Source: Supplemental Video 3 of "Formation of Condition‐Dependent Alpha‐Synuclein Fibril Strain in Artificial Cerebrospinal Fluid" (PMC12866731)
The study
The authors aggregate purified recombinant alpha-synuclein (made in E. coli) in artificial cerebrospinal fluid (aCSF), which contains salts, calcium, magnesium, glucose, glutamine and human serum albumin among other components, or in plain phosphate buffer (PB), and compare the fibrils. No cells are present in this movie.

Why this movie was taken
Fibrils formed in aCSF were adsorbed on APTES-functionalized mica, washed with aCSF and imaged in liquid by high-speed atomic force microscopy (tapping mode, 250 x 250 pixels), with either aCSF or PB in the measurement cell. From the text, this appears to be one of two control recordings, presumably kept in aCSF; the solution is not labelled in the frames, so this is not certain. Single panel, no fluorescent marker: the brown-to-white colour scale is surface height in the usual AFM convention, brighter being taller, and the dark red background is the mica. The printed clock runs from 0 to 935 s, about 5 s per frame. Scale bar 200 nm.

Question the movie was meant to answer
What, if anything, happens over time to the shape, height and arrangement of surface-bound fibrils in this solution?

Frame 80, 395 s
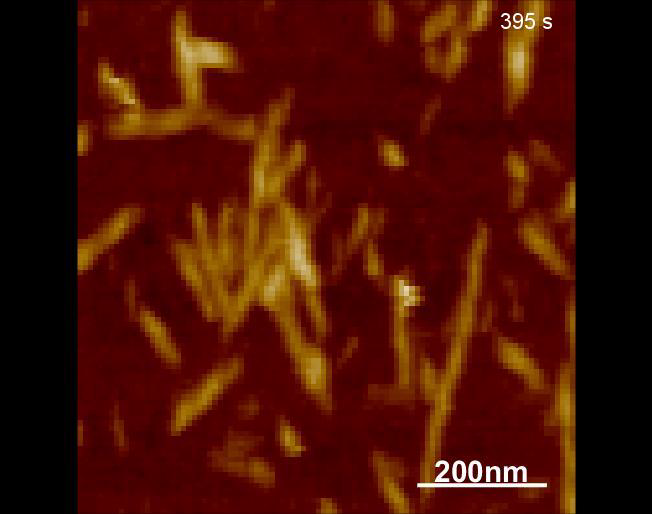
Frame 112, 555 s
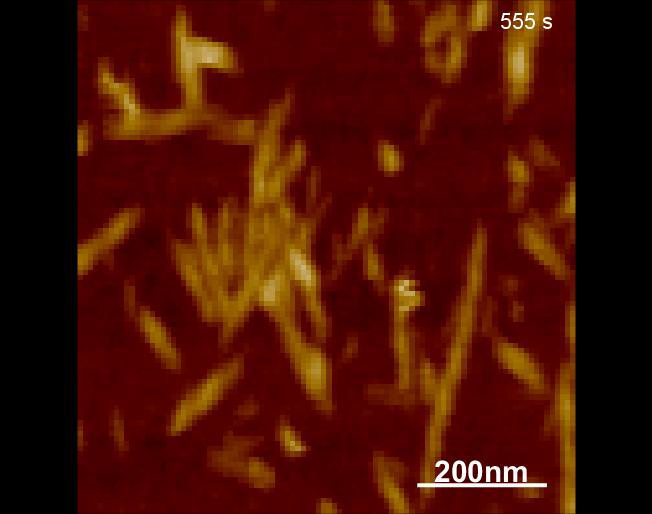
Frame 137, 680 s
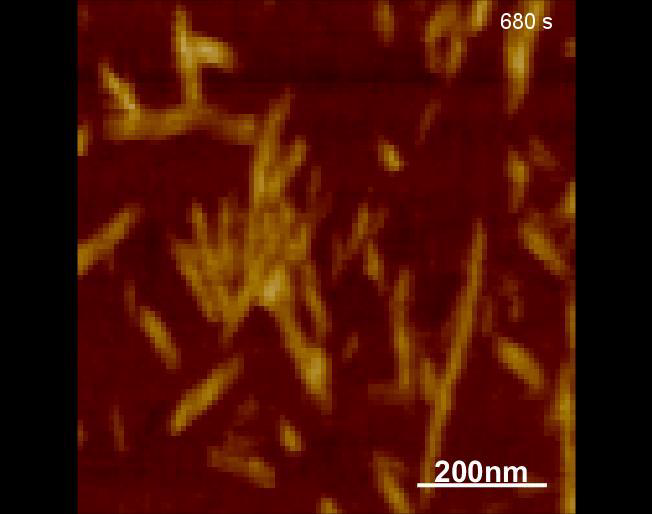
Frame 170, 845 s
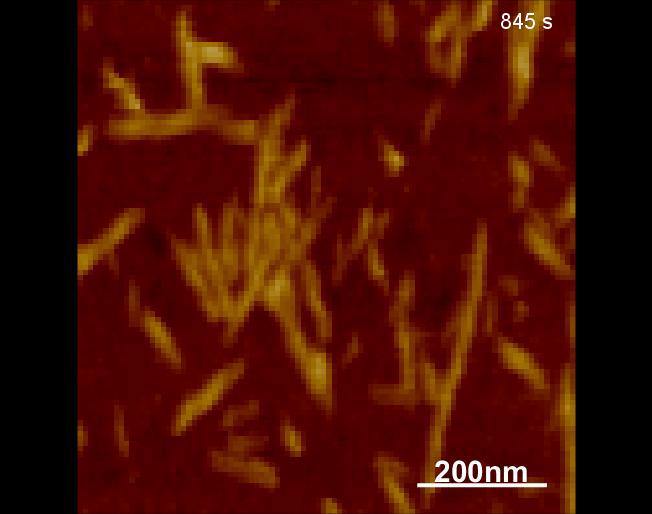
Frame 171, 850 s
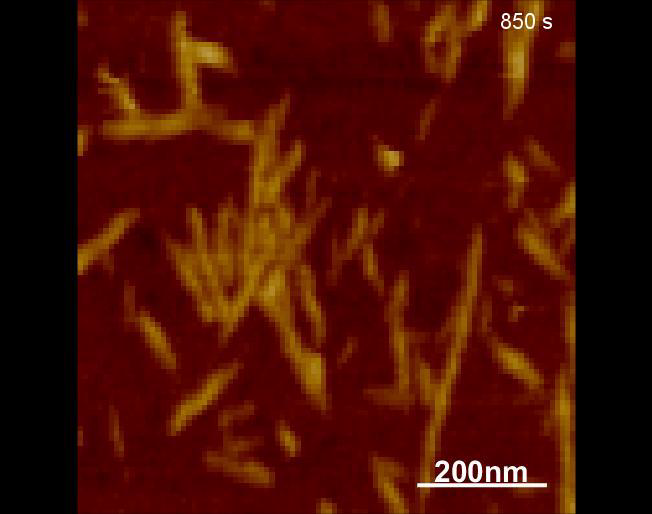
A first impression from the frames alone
Detached fibril half appears to be captured by the mesh, while the second half leaves without a visible landing site. Seen: when the upper half of the ridge is lost at about 405 s, a raised spot appears about 40 nm away and the gaps there stay filled. The remaining half goes at 640-645 s with no matching deposit in the field. Established: amyloid rods can associate laterally. Inference: a fibril network can recapture its own fragments, perhaps through calcium-bridged or sticky contacts, but not reliably. Alternatively, the new raised area is the lost upper fibril no longer hiding rods beneath, or rods displaced by the push.

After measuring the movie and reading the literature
Imaging tip probably shoved fibril piece into gap
In one event, the upper half of the tallest fibril in a clump moved about 50 nm sideways along the scan direction onto its neighbours, where about a third of its measured volume stayed lodged in a gap, while the other half later vanished without a visible landing site; the scanning probe probably moved both, but that cause was not tested.

What could not be tested comes first: no recording varies scan force, rate or direction, so the cause of the movement is inferred. Calcium and albumin cannot be tested either.

The clump contains one fibril lying on others. The reader said its upper half moved next door and its lower half later vanished. The pixels bear this out, for one event each.

In frame 82 (405 s) the upper half disappears and a raised body appears 50 nm to its left, 29 px in x and 1 px in y. In frames 83-84 lost and gained apparent volumes are -29,293 and +29,827; other references give 67-109% in frames 82-85. So most of the piece was there, partly on top of rods and partly over a gap. It did not all stay: from frame 87 about a third remains (10,600 of 31,904). The gap, however, rises from 42 to about 73, level with the next rod, and is still at 70 at the end. The proposed refutation, that the area was already high, fails. A blunt tip cannot reach the gap floor, so the true retained fraction is unknown. The lower half leaves in frames 129-130 (-50,359) with no gain above 3,294 in the clean difference map.

What moved it? Frame 82 is part before and part after: rows above about y 240-245 show the new arrangement, rows below the old, and a horizontal streak links the two sites. The change thus occurred as the probe crossed the piece. Applying one criterion to every abrupt loss I had found, 3 of 6 are split like this (frames 82 and 129, and Video 4 frame 4), all upper side first; 3 of 6 are not, including the later loss of the stacked part. Three measured relocations run mainly along the scan lines, but one of them, a short rod, crept to and fro over many frames without a split. I therefore put tip pushing at about 75%. 'Captured by the mesh' is fair as lodged; jamming and sticking cannot be told apart.

Video 4 has a similar event, but only 17% of the loss is found at the new site. Video 1 shows rods hopping in smears, by eye only; Video 2 gave no clear pair.

The paper calls the controls free of significant changes, and Figure 4E shows PB only. Tip-driven disruption is established for other molecules, so this is a new instance of a known effect. As a caution, these controls contain some scan-linked fibril losses; whether that bears on the PB movies is untested.

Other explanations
1. Spontaneous detachment and adhesive recapture, perhaps through calcium or albumin: about 15%. For: part stays >500 s; 3 of 6 losses have no scan-line split; alpha-synuclein fibrils can attract each other. Against, for this event: motion along the scan line, streak, mid-object switch. Tip-driven detachment followed by adhesion, rather than jamming, is not separable from the best explanation.

2. Unmasking of rods by loss of the upper fibril: about 3% for the gain site. Against: 50 nm away, and the site was stacked to about 101-105 for three frames and then fell back. Unmasking does explain what appears under the ridge itself.

3. Rods already present pushed sideways: about 6%, mainly for the smaller lasting fill. Against: other clump rods do not shift in the difference maps.

4. Noise, drift, display scaling: <1% for the 405 s pair, which stands clear of the field in the difference map. Volume alone is not proof: single-frame largest gains reach 22,012 at the 95th percentile, some from real movement elsewhere.

Undecided: whether the other two thirds left at about 425 s or is hidden because a 24 nm-radius tip cannot reach the gap floor.

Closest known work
Nearest: PMC7496922 (passages read). HS-AFM scanning breaks streptavidin-biotin bonds even under gentle conditions; lateral forces on rising slopes are suggested. Same: removal of raised objects during scanning. Differs: it varied scan parameters, which was not possible here; single proteins on DNA origami. Left as new: one case of a mature alpha-synuclein fibril fragment shifted and part-lodged in a neighbouring gap.

PMC3045926 (passages read): theory of tapping-mode AFM pushing of rigid particles. Same: tip pushing. Differs, and speaks partly against: with dense scan lines, motion should be perpendicular to the fast axis, whereas here it is along it; a single collision ending in a trap could reconcile this (inference).

PMC2951901 (passages read): lithostathine protofibrils join laterally and stack under HS-AFM while growing. Differs: growth, no detached fragment; the authors never saw tip-driven sliding.

PMC8560691 (passages read): short-range attraction and clustering of alpha-synuclein fibrils; no single events.

Seen in search only: PMC7352471, PMC12203585.

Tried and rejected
(1) Claim that all losses switch mid-object: rejected, 3 of 6 abrupt losses do; my earlier description of frame 86 as a less sharp split fails the criterion. (2) Landing site for the second half: spot at (152,411) rises gradually around frames 155-163, long after frame 129. (3) Clump total in a 95x95 px box: slow decline through the movie, cannot settle conservation. (4) Generic step detector on both controls: dominated by alignment jitter and flattening bands, so the six events are those I found by difference maps, not an unbiased census. (5) Overlap of the fields of Videos 3 and 4: template match 0.44 against 0.42 second best, not established.

